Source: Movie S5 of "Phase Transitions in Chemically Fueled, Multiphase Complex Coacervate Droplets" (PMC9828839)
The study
A cell-free synthetic model of membraneless organelles. A short peptide (peptide 2) is mixed with two polyanions, the RNA poly-U (pU) and polystyrene sulfonate (pSS). A carbodiimide fuel turns the peptide into a short-lived, more positively charged form that binds the polyanions; water turns it back. The authors study how this reaction cycle affects droplets and their inner organisation.

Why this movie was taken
To follow coacervate droplets trapped inside one microfluidic water droplet (about 40 µm across, the large round outline) as the reaction proceeds. Green should be Cy3-A15-pU, marking pU; red should be Cy5-pSS, marking pSS; overlap looks yellow. The grey image appears to be transmitted light. Fuel is probably 50 mM, not stated for this file. The printed clock runs 0.00 to 13.28 min over 84 frames, about 9.6 s apart; whether zero is fuel addition is unclear. Scale bar 5 µm.

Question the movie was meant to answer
Does the arrangement of pU and pSS in the trapped droplets change over time, and if so, when and how?

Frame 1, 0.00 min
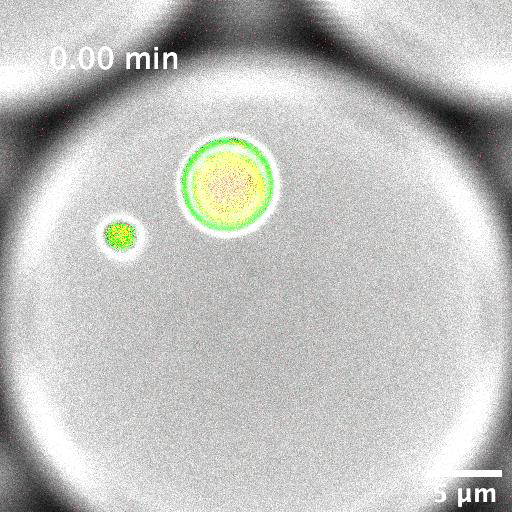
This is a cell-free mimic of a membraneless organelle: complex coacervates held together by attraction between a cationic peptide and two polyanions, pU and pSS, sealed in a water droplet that keeps all the material together. The carbodiimide fuel converts peptide 2 into a more positively charged form that binds the polyanions and draws them into a dense liquid phase. Hydrolysis continually reverts the peptide, so the binding strength and the supply of binding partners should change as fuel runs down. Because pU and pSS compete for the same peptide, probably with different affinities, they may mix or separate as its level changes. The experiment asks whether their arrangement follows the reaction.

At clock zero, condensation has already happened, so this is not a pre-droplet state. A large coacervate, about 6–7 µm across, already has internal organisation: pU alone dominates its rim, while pSS occupies the interior together with pU signal. This suggests a pU-rich shell around a pSS-containing core, although shell above and below the focal plane could contribute to the overlap. A second coacervate, about 2–2.5 µm, is mainly pU with some pSS and no resolved layers. Their round outlines fit liquids shaped by surface tension.

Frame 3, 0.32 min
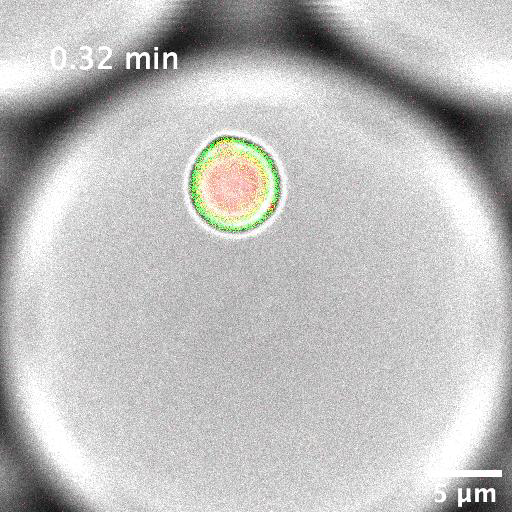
The two coacervates most likely coalesce, which lowers their total surface area and fits their liquid nature. The small droplet meets the pU-rich shell of the large one at 0.16 min, with both still distinct. By 0.32 min only one body remains, its outline slightly drawn out on one side, with mixed pU and pSS signal beneath the bulge. That bulge could be the newcomer still being absorbed, so merging takes about ten seconds or a little more. The small droplet holds only about 5% of the large one's volume, so no clear growth is expected. It could instead lie over the large droplet, out of focus.

The layering survives, with pU still dominating the rim around a pSS core about 5 µm wide. The centre now looks mostly pSS, but this is not good evidence that pU has left it: pU signal falls about fourfold in the centre within one frame and weakens in the rim and dilute phase too, while pSS hardly changes. A lower display setting for pU fits that better than RNA escaping a dense liquid in ten seconds.

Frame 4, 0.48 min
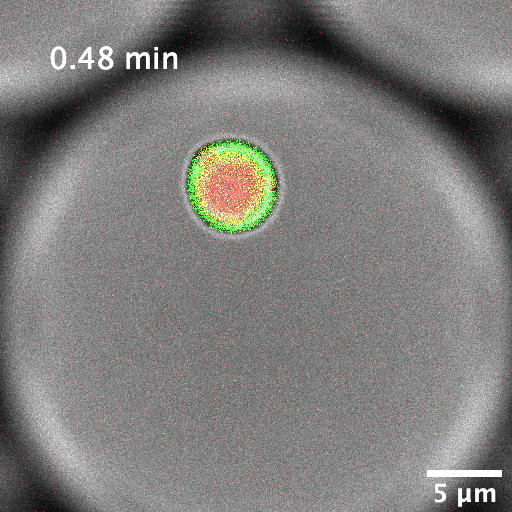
The merged coacervate relaxes to a nearly round shape within about ten seconds: surface tension has pulled in the bulge, as expected if the small droplet's dense phase joined the large one. That strengthens the coalescence reading over a droplet merely lying out of focus above it. Internal sorting looks slower than the rounding. A patch of mixed pSS and pU signal still interrupts the pU rim, now about 1 µm along the shell from the former bulge. It is probably pSS brought in by the newcomer, carried by flow or slight rotation and not yet sorted into the core.

The rest of the layering holds, with a pU rim, a mixed band and a mostly pSS centre, and the diameter stays near 6 µm. pU signal rises again by a similar factor in centre, band and rim, so it reflects display, not pU returning; what carries over between frames is the proportion, with the centre at about a fifth of the rim's pU signal. The stronger-looking core colour does not show pSS enrichment either, because the transmitted-light background is dimmer here.

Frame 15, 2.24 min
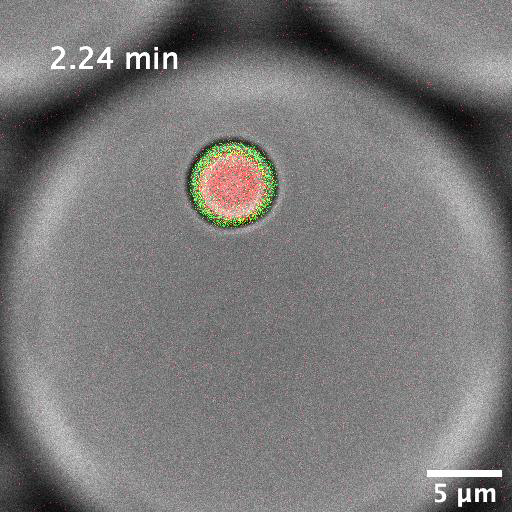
The merged coacervate finishes sorting and settles into two coexisting liquids, a pSS core about 4.8 µm wide inside a thin pU-rich shell. The mixed patch in the shell is only a trace at 0.80 min and gone by 1.12 min, so sorting takes tens of seconds longer than rounding, as expected if polymers must diffuse or flow through a viscous dense phase.

The boundary sharpens a little: the band between core and rim falls from about half of the rim's pU signal at 0.48 min to about a third by 1.12 min, leaving pSS-dominated material nearly up to the shell. After that the layers hardly change, which favours lasting segregation over a passing focal shift. Probably the two polyanions compete for the activated peptide, with pSS binding more strongly and pU left outside. In another system, competition between two partners for one arginine-rich peptide also splits a mixed condensate into coexisting liquids [PMC7870978].

The shell's pU signal drops too, but mostly in a single step by 0.64 min that the core and band share, while the diameter stays near 6 µm. This is mainly display, so the movie does not show pU leaving the coacervate here.

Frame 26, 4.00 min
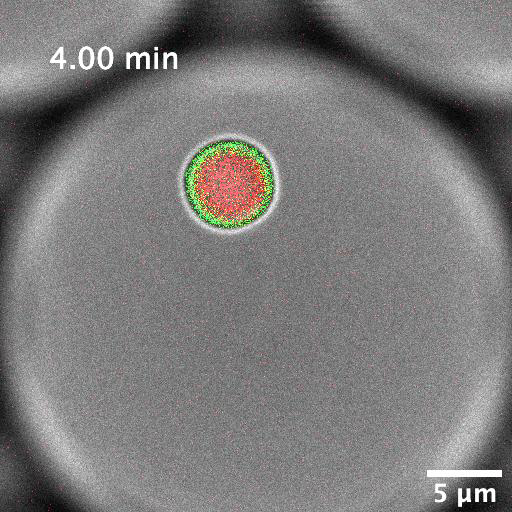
The coacervate holds its two-liquid organisation for almost two minutes: a pSS core, still about 4.8–5.0 µm wide, stays roughly centred inside a continuous pU-rich shell, and the whole droplet remains round and near 6 µm across. Such persistence, long after post-merger sorting ended, suggests that the layers are a locally stable arrangement rather than a leftover of coalescence. The pU phase probably has the lower interfacial tension with water, so it wets and wraps the pSS phase; elsewhere, the relative interfacial tensions decide whether one condensate engulfs another [PMC7870978].

The constant size, and the absence of any new droplet in the surrounding dilute phase, suggest that peptide activation and hydrolysis roughly balance, or that peptide loss is still too small to shrink the droplet.

The droplet's transmitted-light edge gradually turns from dark to bright, so focus or droplet height is drifting. The layers survive this, and the edge of the pSS core even looks sharper, which supports a true core and shell. The shell's pU signal does not decline, so nothing here suggests that pU is leaving.

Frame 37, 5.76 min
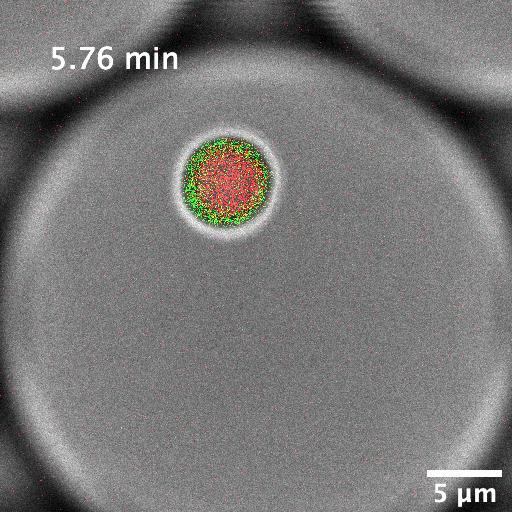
The coacervate keeps its two-liquid organisation but loses its symmetry: the pU shell grows thicker on one side and the pSS core sits off-centre. The centre of the pU signal lies only about 0.2 µm from that of pSS at 4.00 min, but 0.4–0.5 µm from about 5.1 min, on the same side in most frames. A liquid core in a liquid shell can drift like this at little energy cost, and a weakening pU wetting layer would let it go further.

The boundary between core and shell also looks more ragged at 5.76 min. The pSS core nevertheless keeps its width, about 4.9 µm, and its brightness, while the droplet's bright transmitted-light edge widens, so defocus explains the blurring better than intermixing of the polyanions. Total pU and pSS signals stay within about 5% of their earlier levels, the whole droplet stays round and near 6 µm wide, and no new droplets appear in this water droplet, all of which argue against substantial dissolution so far. Segregation persists; what changes is the symmetry of the shell.

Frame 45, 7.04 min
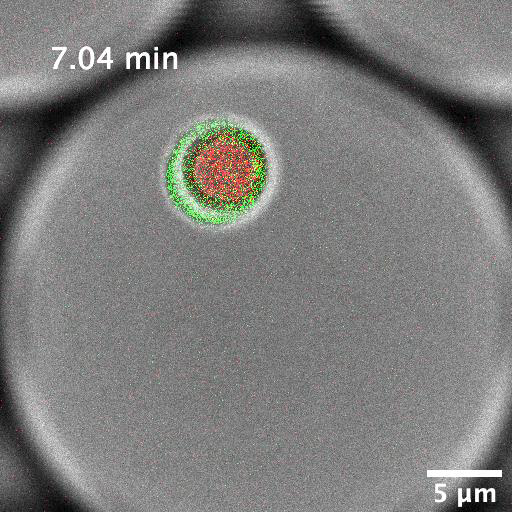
The coacervate loses its concentric layout: the pSS core becomes clearly off-centre and the pU phase forms a thick cap on the side where the shell was already thicker. By 6.40 min the outline bulges and the core sits to the opposite side; the cap is dim at 6.72 min and bright by 6.88 min. A transmitted-light arc now separates it from the core-containing body, consistent with an internal phase boundary. By 7.04 min the cap's pU peak lies about 3.7 µm from the core's centre, where the shell's had been about 2.5 µm, while on the far side pU still lies directly against the core.

The whole coacervate is now about 7 µm across, but pSS stays in a round core about 4.6 µm wide. This argues against intermixing.

Falling activated peptide could be changing the interfacial tensions and loosening the pU phase, so that it swells and partly dewets the core. The sudden rise in pU signal at 6.88 min needs no arriving droplet: the core's pU rises about threefold in the same frame and the neighbouring water droplets also gain slightly, so the display was brightened. The core is displaced, not expelled.

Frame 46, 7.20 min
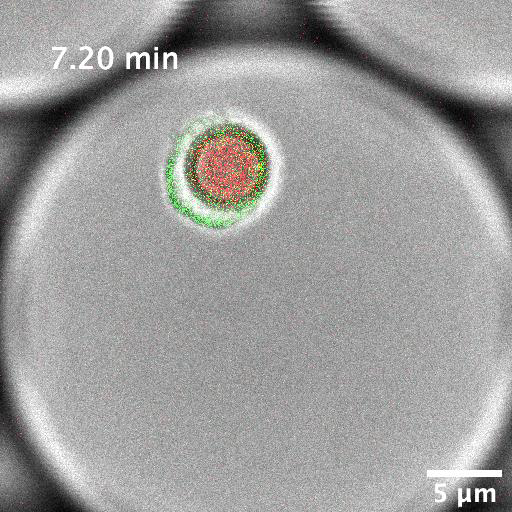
The pU phase appears to separate from the core-containing body and starts to break down on one side. In about ten seconds, the clear band between the pU cap and the body widens to nearly 1 µm, with little pU signal, as the cap's peak moves from about 3.7 to 4.1 µm from the core's centre. The cap thins to a narrow crescent and, along part of its arc, turns faint and ragged. A smooth outline means surface tension is holding an interface; a frayed one suggests that this stretch of pU phase is losing cohesion.

The pSS core stays round and about 4.6–4.7 µm wide, with some pU still against it on the side away from the cap, so the change is selective. Probably, as activated peptide falls, pU loses its partner first and pSS retains it, as expected if pSS binds more tightly. The clear band could be dilute solution opening between the two phases.

The transmitted-light background also brightens across the field, so it exaggerates the band and dulls the fluorescence, but it cannot explain the cap's retreat or the one-sided fraying.

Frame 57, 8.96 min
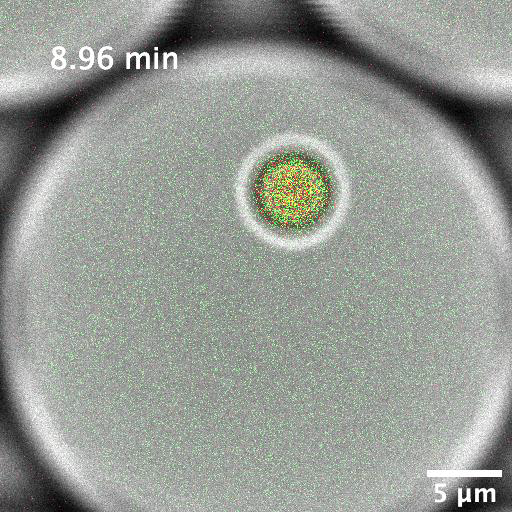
The pU phase breaks apart while the pSS coacervate survives. By 7.52 min the cap has crumbled into fragments scattered up to several micrometres away, and by 7.84 min little separate pU-rich material remains. This selective loss within about 40 s supports pU losing its activated peptide first, and fragmentation speeds dissolution by exposing more surface. The remaining body stays round, about 5 µm across, and drifts roughly 5 µm through the water droplet, having been almost stationary while the shell was intact.

The body is not free of pU. By 7.84 min its pU no longer forms a rim and instead follows the pSS, so some pU stays in or around the pSS liquid. The sudden overlap at 8.00 and 8.32 min does not show pU entering: pU signal rises about fourfold and then twofold, each in a single frame, and steps up at the same moments in the dilute phase and in the neighbouring water droplets, while pSS does not rise. The display was brightened. The same steps reveal pU in the dilute phase, first with specks and then evenly, as expected for released RNA, but not when it arrived. A pU-bright spot at the body's edge at 8.64 min is gone by 8.96 min, absorbed, dissolved or out of view.

The same bright optical ring surrounds the body without any cap, so the earlier clear band need not have been dilute solution.

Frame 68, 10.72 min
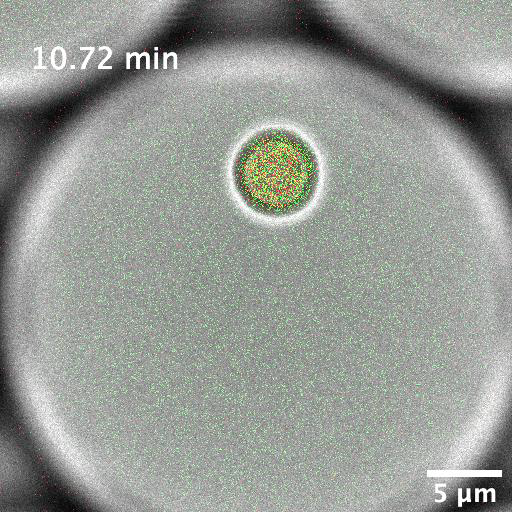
The surviving coacervate persists as a pSS-containing liquid that still holds pU, with no sign of dissolving: it stays round and near 5.5 µm across for almost two minutes. Enough activated peptide, or another attraction, must remain to hold pSS together after the pU phase broke up.

Between 9.60 and 9.92 min the body shifts about 2 µm towards the wall of the water droplet, and its optical ring abruptly sharpens and narrows, so it probably also changed height. In this sharper view, pSS and pU overlap throughout a core of roughly 4.8 µm, and the pU signal reaches about 0.25 µm further out all round. This thin rim is no stronger relative to the centre at 10.72 min than at 8.96 min, so pU is not collecting at the interface; it could be a slight residual coat or a difference in how the two labels are imaged.

Both signals inside the body weaken by roughly a fifth over the interval while its width does not fall. Bleaching or a changed height could explain that, as could slow loss of both polyanions. pU signal in the dilute phase stays even, with no new droplets, consistent with released RNA remaining dissolved.

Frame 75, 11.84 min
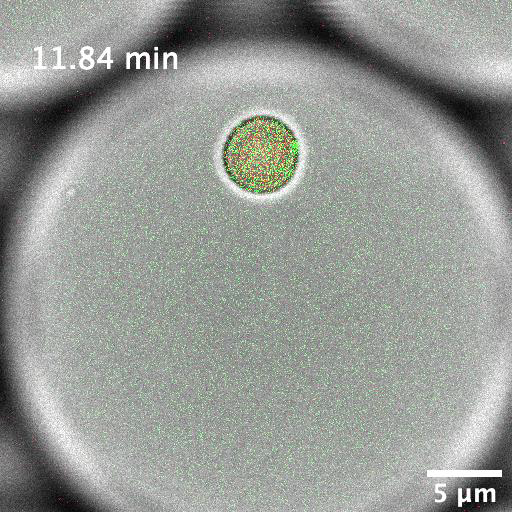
The surviving coacervate still carries pU-rich material: small patches, about 0.5–0.8 µm, show up on or near its surface from 10.88 min, while the interior remains a mixture of pSS and pU. The patches change position around the periphery. Two sit about 2.5–2.8 µm apart from 11.36 to 11.68 min, and between 11.36 and 11.52 min both move round the edge by about 40° in the same direction, which suggests that the whole body turns with the patches attached. Only one is obvious at 11.84 min. They are probably residual pU phase that partly wets the pSS liquid, and the second may have fused, dissolved or left focus. New capture from the dilute phase is less likely, since no pU droplets are seen there.

The shell has broken up, but separation into two phases has not ended completely.

The body stays round. Its outline narrows to about 5.1–5.3 µm, mostly within the first 20 s as its optical edge sharpens, while the width of its pSS signal stays near 4.6 µm, so this is weak evidence for dissolution.

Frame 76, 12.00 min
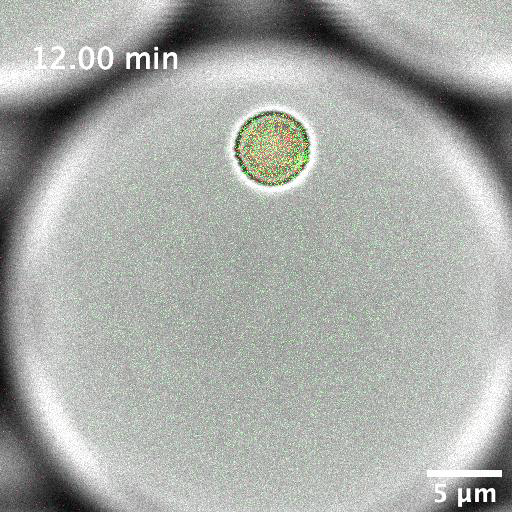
The surviving coacervate keeps its mixed pSS and pU interior, and one pU-rich patch stays on its edge, so a trace of the separate pU phase persists into the twelfth minute. The patch now sits about 1 µm further round the edge, a turn of roughly 30°, while the whole body drifts nearly 0.9 µm, mostly along the wall of the water droplet. This fits a residual pU domain carried round as the body rotates or as flow moves along its surface, although a new patch coming into focus cannot be excluded. The patch looks a little less compact, with overlap signal beside it; it may be spreading or mixing into the pSS liquid, but one frame is weak evidence.

The body stays round and near 5.1 µm, so the earlier narrowing has not continued and pSS is not visibly dissolving. The fainter pU signal in the dilute phase coincides with brighter transmitted light, so it does not show pU being recaptured.

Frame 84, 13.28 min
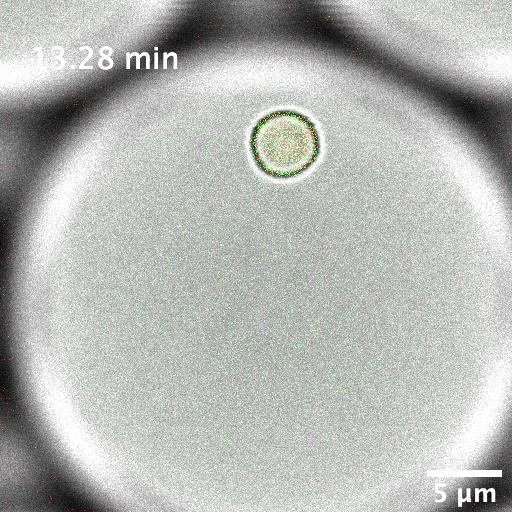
The coacervate now seems to lose material slowly. Its diameter falls from about 5.0 to 4.8 µm by 13.12 min in fairly similar focus, then to about 4.6 µm as the optical edge changes. The earlier part corresponds to roughly a tenth of the volume, probably because activated peptide no longer keeps pace with hydrolysis; this makes the earlier view that narrowing had stopped look premature, though focus still limits certainty.

The pU-rich patches appear at different places on the edge, notably at 12.64 and 13.12 min, and none is obvious at 13.28 min. The body also wanders by up to about 1.5 µm between frames without lasting direction. Brownian motion and rotation could explain both for a droplet this size.

The final ring-and-core look does not show a rebuilt pU shell: brighter transmitted light washes out the still mixed interior, while the dark optical edge makes rim pU stand out. The movie ends with the coacervate partly mixed, not dissolved.

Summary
The carbodiimide fuel makes peptide 2 transiently more positively charged, letting it condense pU and pSS, while hydrolysis removes this binding partner. At 0.00 min a large layered coacervate and a small, mainly pU one already exist. They most likely coalesce by 0.32 min. The merged droplet rounds up within about ten seconds, then sorts by about 1.1 min into a pSS core inside a pU-rich shell. This arrangement persists for about five minutes at roughly 6 µm across, with the shell growing thicker on one side from about 5 min. From 6.40 min the pU phase gathers into a cap on that side, which draws away from the core, frays at 7.20 min and has fragmented by 7.52 min. By 7.84 min little separate pU remains, and the surviving pSS body holds pU without a clear rim. Small pU patches come and go at its edge, turning with the body. It apparently shrinks to about 4.8 µm by 13.12 min (4.6 µm at 13.28 min in changed focus) without dissolving. Probably falling activated peptide releases pU first because pSS binds more strongly, but peptide and fuel were not measured.

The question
Yes, the arrangement changes, and the movie answers partly: the sequence is clear, the cause is not. A pSS core inside a pU shell is present from about 1.1 min (2.24 and 4.00 min frames) and loses its symmetry by 5.1–5.76 min, when its blurred boundary is probably defocus. Reorganisation runs from 6.40 to 7.84 min: the core becomes clearly off-centre beside a pU cap (7.04 min), then the pU phase breaks apart. From 7.84 to 13.28 min pU and pSS overlap in one body with a thin, uneven pU edge. Sudden changes in pU brightness are not events: the drop at 0.32 min and the rises at 6.88, 8.00 and 8.32 min occur in one frame and extend beyond the droplet's shell, to the core and dilute phase and, for the rises, to neighbouring water droplets. Amounts of pU therefore cannot be compared across them, but positions can. Drifting focus, an uncertain fuel time and a single coacervate limit the conclusion further.

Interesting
First, the coacervate becomes mobile as its shell fails. It moves only about 0.1–0.2 µm between frames until about 5 min, 0.7 µm during the breakup and about 1 µm afterwards. A free 5–6 µm droplet in water should move 1–2 µm in that time, so the intact pU shell may wet and hold the droplet to a boundary of the water droplet. In related water droplets, most pSS coacervates lay at the bottom and motion was purely Brownian [PMC9400878], so settling could contribute. Confidence: moderate. Test with 3D tracking and different surfactants.

Second, the pU phase leaves as a cap and fragments, not by even thinning, and the shell is already lopsided more than a minute before. This could mean dewetting as interfacial tensions change. A passing pU droplet is less likely, because the sudden brightening of the cap is a display change. Confidence: moderate. Test with fast z-stacks across many droplets and measured activated peptide.

Third, the surviving pSS body keeps some pU. This looks like remixing when the display brightens, but the overlap pattern is already there at 7.84 min, so pU may simply have stayed dissolved in the pSS phase all along. In related work Cy3-A15 labels pU by hybridising to it [PMC9400878], so detached probe partitioning alone remains possible. Confidence: low to moderate. Test with covalently labelled pU, a probe-only control and fixed display settings.

